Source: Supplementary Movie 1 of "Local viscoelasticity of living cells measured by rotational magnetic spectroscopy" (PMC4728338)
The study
The author places micron-size magnetic wires, made of iron oxide nanoparticles held together by polymers, inside living cultured cells, applies a rotating magnetic field, and uses the wires' motion to study the mechanical properties of the cytoplasm.

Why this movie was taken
It is one of a set recorded at different field frequencies. It shows one 2.8 µm long wire inside a mouse NIH/3T3 fibroblast, under a 14 mT field rotating at 0.146 rad/s (one field turn in about 43 s). It is a single-panel bright-field view (×100 objective) with no fluorescent marker; the field itself is not visible. The printed clock runs from 0 to 134 s; the file has 900 frames. There is no scale bar; the wire length gives the scale. The temperature of this recording is not stated.

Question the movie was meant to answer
How do the orientation and position of the wire behave over time under the rotating field at this frequency, and how does any motion compare with that of the field?

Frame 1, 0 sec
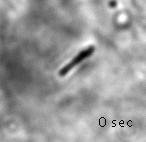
The fibroblast's cytoplasm is the material under test: a crowded fluid threaded by actin, microtubules and intermediate filaments, packed with organelles and kept in motion by ATP-driven motors. In cells generally, such a medium resists quick deformation elastically, while over longer times filaments turn over, crosslinks release and the contents can flow. The engulfed wire lets the experiment ask which behaviour dominates over tens of seconds. Its magnetic torque pulls it toward the field, while the surrounding cytoplasm resists with viscous drag and elastic recoil. If the cytoplasm flows fast enough, the wire should follow each 43 s turn with a constant lag; if not, it should fall behind and swing back, and a purely elastic gel would hold it near one orientation.

At the start, the wire lies straight and sharply focused along its whole length, so it is close to the focal plane and can be read as a rigid needle. Granular texture and a few round bodies, probably vesicles or lipid droplets, surround it, consistent with organelle-rich cytoplasm. No cell edge or clear nucleus identifies the region, and bright-field cannot show whether a membrane encloses the wire. One frame gives an orientation, but neither motion nor lag.

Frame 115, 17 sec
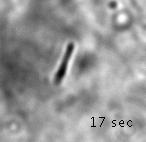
The cytoplasm is yielding around the wire: its contents are rearranging within seconds, so drag slows the turn but no elastic hold stops it. Tracked by its thicker end, the wire turns about 150° in one sense without swinging back. The field turns about 142° in 17 s, so the averages nearly agree. This argues against a purely elastic gel at this timescale, and fits a medium that flows. The lag itself stays unknown because the field is unseen.

The turn is uneven, and its main event is a sudden slip. The wire runs at about three-quarters of the field's rate until 10.7 s and loses some 20°. It then jumps about 22° in 0.6 s, its centre shifting some 0.3 µm, and gradually eases back to the field's pace. The surrounding vesicles do not jump with it. This looks like catch and release: a local constraint holds the wire while its lag builds, then gives way. The blurred dark body could be that constraint, since the thicker end comes clear of it in the slip, but it may lie at another depth.

The wire's centre has moved about 0.8 µm by 17 s while the round bodies nearby hardly move, suggesting off-centre turning or a local push rather than whole-cell movement.

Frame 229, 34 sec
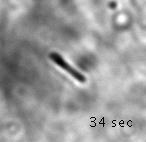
The cytoplasm keeps flowing around the wire but now lets it turn more slowly than the field. The wire turns about 105–110° in the same sense with no visible backswing, while the field turns about 142°, so its lag has grown by roughly 35°. It starts near the field's rate, falls to about three-quarters of it from around 20 s, and to about 0.6 near 28–31 s. A growing lag changes the magnetic torque, so this could be a recoverable slowdown or the approach to losing step; uneven local resistance would fit.

The slowdown sets in about when the thinner end reaches the dark body in projection, and deepens as it crosses. The body is not displaced, so contact is not shown and it may lie at another depth, but local resistance on that side of the wire remains a candidate.

The wire's centre shifts only about 0.4 µm, while nearby round bodies stay put. The earlier drift was therefore not steady transport, and probably reflected uneven surroundings or transient pushing.

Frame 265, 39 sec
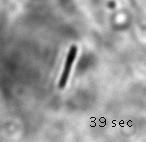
The cytoplasm is now letting the wire catch up: the slowdown was recoverable, and the wire had not lost step. Over about 5 s the wire turns roughly 70° in the same sense, against about 45° for the field. It speeds up throughout, from about the field's rate at first to more than twice that by the end, with no backswing. This removes most of the lag gained by 34 s, so the wire's total turn nearly matches the field's again.

In a uniform viscous fluid under a steady rotating field, a wire lagging steadily would not overtake. Local resistance has therefore probably fallen, perhaps because crosslinks released or meshwork gave way, letting torque built up by the lag speed the turn. An uneven field could also contribute.

The wire's centre barely moves, and its ends sweep past neighbouring organelles without visibly displacing them. The yielding therefore looks local, and no active transport of the wire is evident.

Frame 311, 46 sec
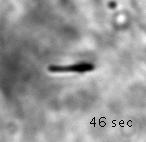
The cytoplasm is letting the wire finish its catch-up and settle back to the field's pace. The wire turns about 70° in the same sense over roughly 7 s, against about 57° for the field. It slows from nearly twice the field's rate to about that rate, with no backswing. A falling lag would produce this: as the wire nears the field direction, magnetic torque drops until it just balances drag. The wire has now made slightly more than one turn overall, matching the field within reading error, so its average motion is synchronous despite the uneven path.

Its thicker end sweeps over the dark body in projection. The body becomes hard to separate from the wire, so contact cannot be excluded, but no stall is evident. The wire's centre shifts about 0.3 µm and nearby round bodies stay nearly still, so the flow probably remains confined to the wire's surroundings. A renewed rise in local resistance could also explain the slowing.

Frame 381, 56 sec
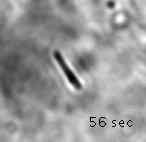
The cytoplasm is slowing the wire again: the pace regained by 46 s did not last. Over about 10 s the wire turns roughly 58° in the same sense, against about 85° for the field, so its lag grows by some 27°. Its rate is fairly even, near 17° per 3 s, with no halt or backswing, which suggests sustained drag more than a catch-and-release obstacle.

By the running total, the wire also turned slowly through most of these orientations in its first turn, before the slip at 11 s. That gives some support to a spatially fixed cause, such as lasting local structure or an uneven field. But the slip does not recur here at the same orientation, so resistance has also changed, probably as filaments and organelles rearrange.

The dark body re-emerges, still blurred, as the thicker end moves away. The slow turn continues after they separate, so persistent contact is unlikely to explain it. The wire's centre shifts only about 0.4 µm, so it is still mainly turning in place. Whether this lag recovers is not yet visible.

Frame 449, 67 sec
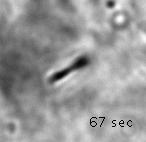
The cytoplasm is again letting the wire keep pace with the field, and the lag gained by 56 s begins to recover. Over this interval the wire turns about 90° in the same sense, against about 85° for the field. It stays slightly slower than the field until about 60 s, then quickens to about 1.5 times the field's rate near 61 s and stays at or a little above that rate, with no backswing. Measured from its greatest lag at 60 s, it regains about 14°. Local softening is a likely cause; a larger lag could instead have raised the torque, but only below 45°, where torque on a wire magnetised by the field peaks, and the actual lag is unseen. Since the start the wire has made about one and a half turns, so it remains synchronous on average.

The thinner end comes to overlap the dark body, making it look like the thicker one, without slowing below the field's rate for any length of time so far. The wire's centre shifts by only 0.1–0.2 µm. One end of the wire blurs while a distant vesicle and small granules change contrast, which a slight focus drift could explain.

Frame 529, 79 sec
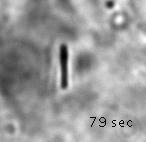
The cytoplasm is letting the wire recover its second lag, so it still behaves as a flowing medium. Over about 12 s the wire turns roughly 120° in the same sense, against about 100° for the field. It first dips to about three-quarters of the field's rate near 68 s, quickens from 70 s, and turns about 70° between 73 and 79 s while the field turns 50°, with no backswing. Its running total, a little over 1.8 turns, again matches the field's within reading error.

The dip comes while the thinner end lies over the dark body, and the wire speeds up as that end clears it. One turn earlier the wire also slowed with this end over the body, then caught up after leaving it. A position-fixed influence, such as lasting structure or an uneven field, is thus plausible, though the dip is shorter this time and two events cannot separate it from changing local resistance.

The dark body stays blurred and in place as the wire leaves it, so no tether is evident. The wire's centre drifts only about 0.4 µm and nearby vesicles barely move, so turning still dominates.

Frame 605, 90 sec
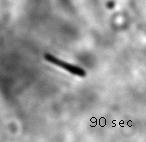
The cytoplasm lets the wire run ahead of the field's pace again, so the second catch-up has gone on to shrink the lag further. Over about 11 s the wire turns roughly 115° in the same sense, against about 93° for the field. It goes slightly slower than the field until about 82 s, then gains most over the next 4–5 s, at up to 1.8 times the field's rate. After that it turns near or just above the field's rate, with no backswing. It completes its second full turn near 84 s, about two seconds before the field does.

The fast stretch falls some 40° later in the turn than the peak of the first turn's catch-up, so it overlaps only that event's tail. By the running total the wire also passed some of these orientations slowly at the start. Lasting structure alone therefore does not fix the timing; resistance has probably also changed as the meshwork rearranged.

The thicker end crosses the dark body without stalling, again arguing against an obstacle for that end. The wire's centre shifts only about 0.1 µm, so it turns almost purely in place, without evident transport.

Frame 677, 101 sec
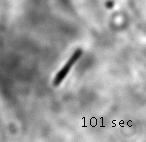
The cytoplasm still flows around the wire, but its resistance remains uneven. Over about 11 s the wire turns roughly 100° in the same sense, against about 90° for the field. It starts near or just below the field's pace, speeds up to about 1.5 times that rate between 94 and 97 s, then eases to slightly below it by 101 s, with no halt or backswing. A brief local softening would release it this way, and the shrinking lag would then reduce its torque and slow it; renewed resistance could do the same.

The slowing coincides with the thinner end's approach to the dark body, but that body stays blurred and in place, so contact is not shown. By the running total, the wire has made about 2.5 turns while the field, at its stated frequency, made 2.35. The wire is still synchronous, with a lag about 40° smaller than at the start unless the clock or field frequency is a few percent off. Its centre shifts only about 0.2 µm while nearby vesicles stay put, so no active transport is evident. A bright fringe now surrounds the wire, suggesting a slight depth change without marked tilt, since its projected length is nearly unchanged.

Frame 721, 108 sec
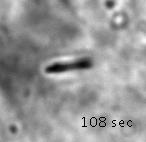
The cytoplasm is slowing the wire once more, though it still flows. Over about 6.5 s the wire turns roughly 46° in the same sense, against about 55° for the field, so its lag grows by some 10°. It runs at about 0.8–0.9 of the field's rate until near 105 s, then eases to about three-quarters, with no halt or backswing. Viscous drag in an uneven meshwork would do this. The wire has made about 2.6 turns, still about 30° further than the field's stated frequency predicts.

The slowing deepens as the thinner end overlaps the dark body. The wire also slowed there in both earlier turns, though only briefly one turn ago. A recurring local resistance on that side is therefore plausible, but the body itself stays in place and contact is not shown. The wire's centre shifts only about 0.1 µm.

A distant vesicle darkens and small granules appear or fade without much lateral movement. Organelles may be shifting in depth, but slight focus drift could also explain this.

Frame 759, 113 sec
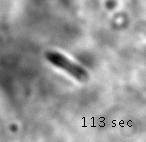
The cytoplasm is again letting the wire turn at nearly the field's pace, so the slowdown at 108 s did not become a loss of step. Over about 5 s the wire turns roughly 40° in the same sense, against 42–47° for the field. It stays at about two-thirds to nine-tenths of the field's rate until about 112 s, then rises briefly to near it, with no backswing. The local meshwork may have softened, or the slightly larger lag may have raised the torque, if that lag is still below 45°. The wire has made about 2.7 turns, some 20° further than the field's stated frequency predicts.

The pace recovers as the thinner end clears the dark body, as in both earlier turns. A recurring local resistance therefore gains further support, although the body stays in place and contact is not shown.

The wire's centre moves only slightly, within what its blur allows to be measured, and nearby vesicles stay put. The wire is now out of focus, and its thinner end pales while the other stays dark. It may have tilted slightly in depth, too little to shorten its projection measurably, but a focus drift could contribute.

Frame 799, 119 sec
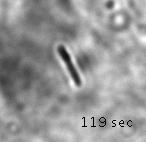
The cytoplasm is holding the wire back again, then beginning to release it. Over about 6 s the wire turns roughly 30–33° in the same sense, against about 50° for the field, so its lag grows by some 17–20°. It advances only about 12–15° in the first 3 s, then speeds up to near or above the field's rate in the last second, without backswing. The surrounding meshwork probably yields then, since a wider lag would raise the torque only if it is still below 45°. With about 2.8 turns completed, the wire's running total again matches the field's, so it remains synchronous.

By the running total, this slow stretch ends near the orientation where the first turn's catch-up began at 34 s. That supports a recurring local resistance. However, the wire turned faster than the field through the same orientations in its second turn, so the resistance also changes. The wire's centre shifts only slightly.

Around 115–116 s the wire and distant organelles change contrast together, so focus moved. The wire then looks sharp along its length, so it lies nearly flat, and much of its earlier blur came from focus.

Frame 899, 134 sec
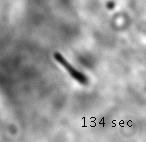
The cytoplasm lets the wire recover its third lag, so over the whole movie it behaves as a flowing viscoelastic medium, not a gel holding the wire. Over 15 s the wire turns roughly 160° in the same sense, against about 126° for the field. It runs at about 1.7 times the field's rate until near 121 s, close to that rate until 124 s, then climbs to about 1.8 times it by 131 s and slows to about 0.6. No backswing appears.

The wire ends with about 3.2 turns, against 3.1 for the field, so its motion is synchronous on average at this frequency, with a varying lag. Fast and slow stretches recur at some orientations but not at others from turn to turn. Lasting local structure or an uneven field may therefore contribute, with changing meshwork resistance added.

The wire's centre shifts only about 0.2 µm. From about 125 to 133 s its thinner end pales while distant vesicles look steady, so a slight tilt is plausible; by 134 s vesicle contrast changes too and the wire sharpens, suggesting a focus shift.

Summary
The fibroblast's cytoplasm is a crowded medium of filaments and organelles. Here magnetic torque pushes the wire through it against drag and any elastic recoil. Over 134 s the cytoplasm keeps yielding: the wire turns in one sense, with no visible backswing and no halt. It lags at first, slips forward about 22° in 0.6 s at 11 s, falls behind again from about 17 to 35 s, catches up by 46 s, and lags until 60 s. It then gains on the field, with short pauses, until about 98 s, slows until about 119 s and recovers by 131 s. Local resistance that rises and gives way probably sets the timing. A growing lag raises the torque only up to 45°.

The wire makes about 3.2 turns against 3.1 for the field. Its centre moves most in the first 17 s, and after 25 s stays within about 0.6 µm. Bright-field cannot show the filaments, or whether a membrane encloses the wire; earlier electron microscopy of such wires in NIH/3T3 cells, as reported elsewhere, found them free in the cytosol [PMC13733821].

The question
The wire follows the field on average, turning continuously in one sense while staying nearly in place. Its rate over a second or two varies from about half to twice the field's, so the motion is synchronous but not steady. Relative to the stated field its lag swings over nearly 80°, or about 55° if its own mean rate is used. In a uniform viscous fluid a wire in step would settle at one lag below 45°. The companion movies at 1.18 and 3.78 rad/s show the asynchronous case, with forward turns and backswings about twice per field turn. Their captions give 0.15 rad/s as the frequency where step is lost. This recording therefore sits just below that limit, where small changes in local resistance should give large changes in lag. Stretches at twice the field's rate need a local drop in resistance or release of stored strain.

The movie answers clearly for orientation and position, and partly for comparison with the field: only changes in lag can be read, because the field is unseen. One frequency cannot give the viscosity, the elasticity or the frequency at which the wire loses step.

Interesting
1. In all three turns the wire runs at or below the field's rate while its thinner end lies over the dark body, and mostly faster through orientations about a quarter to a third of a turn later. Elsewhere the turns do not match. Lasting structure beside the wire or an uneven field could add to a changing resistance. Confidence is low to moderate. Test: turn the same wire the opposite way, repeat in a simple viscous fluid, and disrupt actin or microtubules separately.

2. The lag ends about 35–40° smaller than it began. Repeated turning may have loosened the local meshwork, or the wire may have started with a large lag. Confidence is low, because a 3–4% error in clock or frequency would look the same, and the swings in the companion movies depart from their stated frequencies by about 2% and 7%. Test: record the field direction over many turns, then pause and restart to see whether resistance recovers.

3. A vesicle a few micrometres away shifts only about 0.3 µm, as a slow drift, while the wire spins. It may be caged by the cytoskeleton, with flow confined near the wire. Confidence is moderate for the small motion and low for the cause. In dog kidney epithelial cells, removing microtubules with nocodazole roughly halved the viscosity such wires report [PMC13733821]. Test: track labelled organelles with the field on and off, with and without nocodazole or ATP depletion.

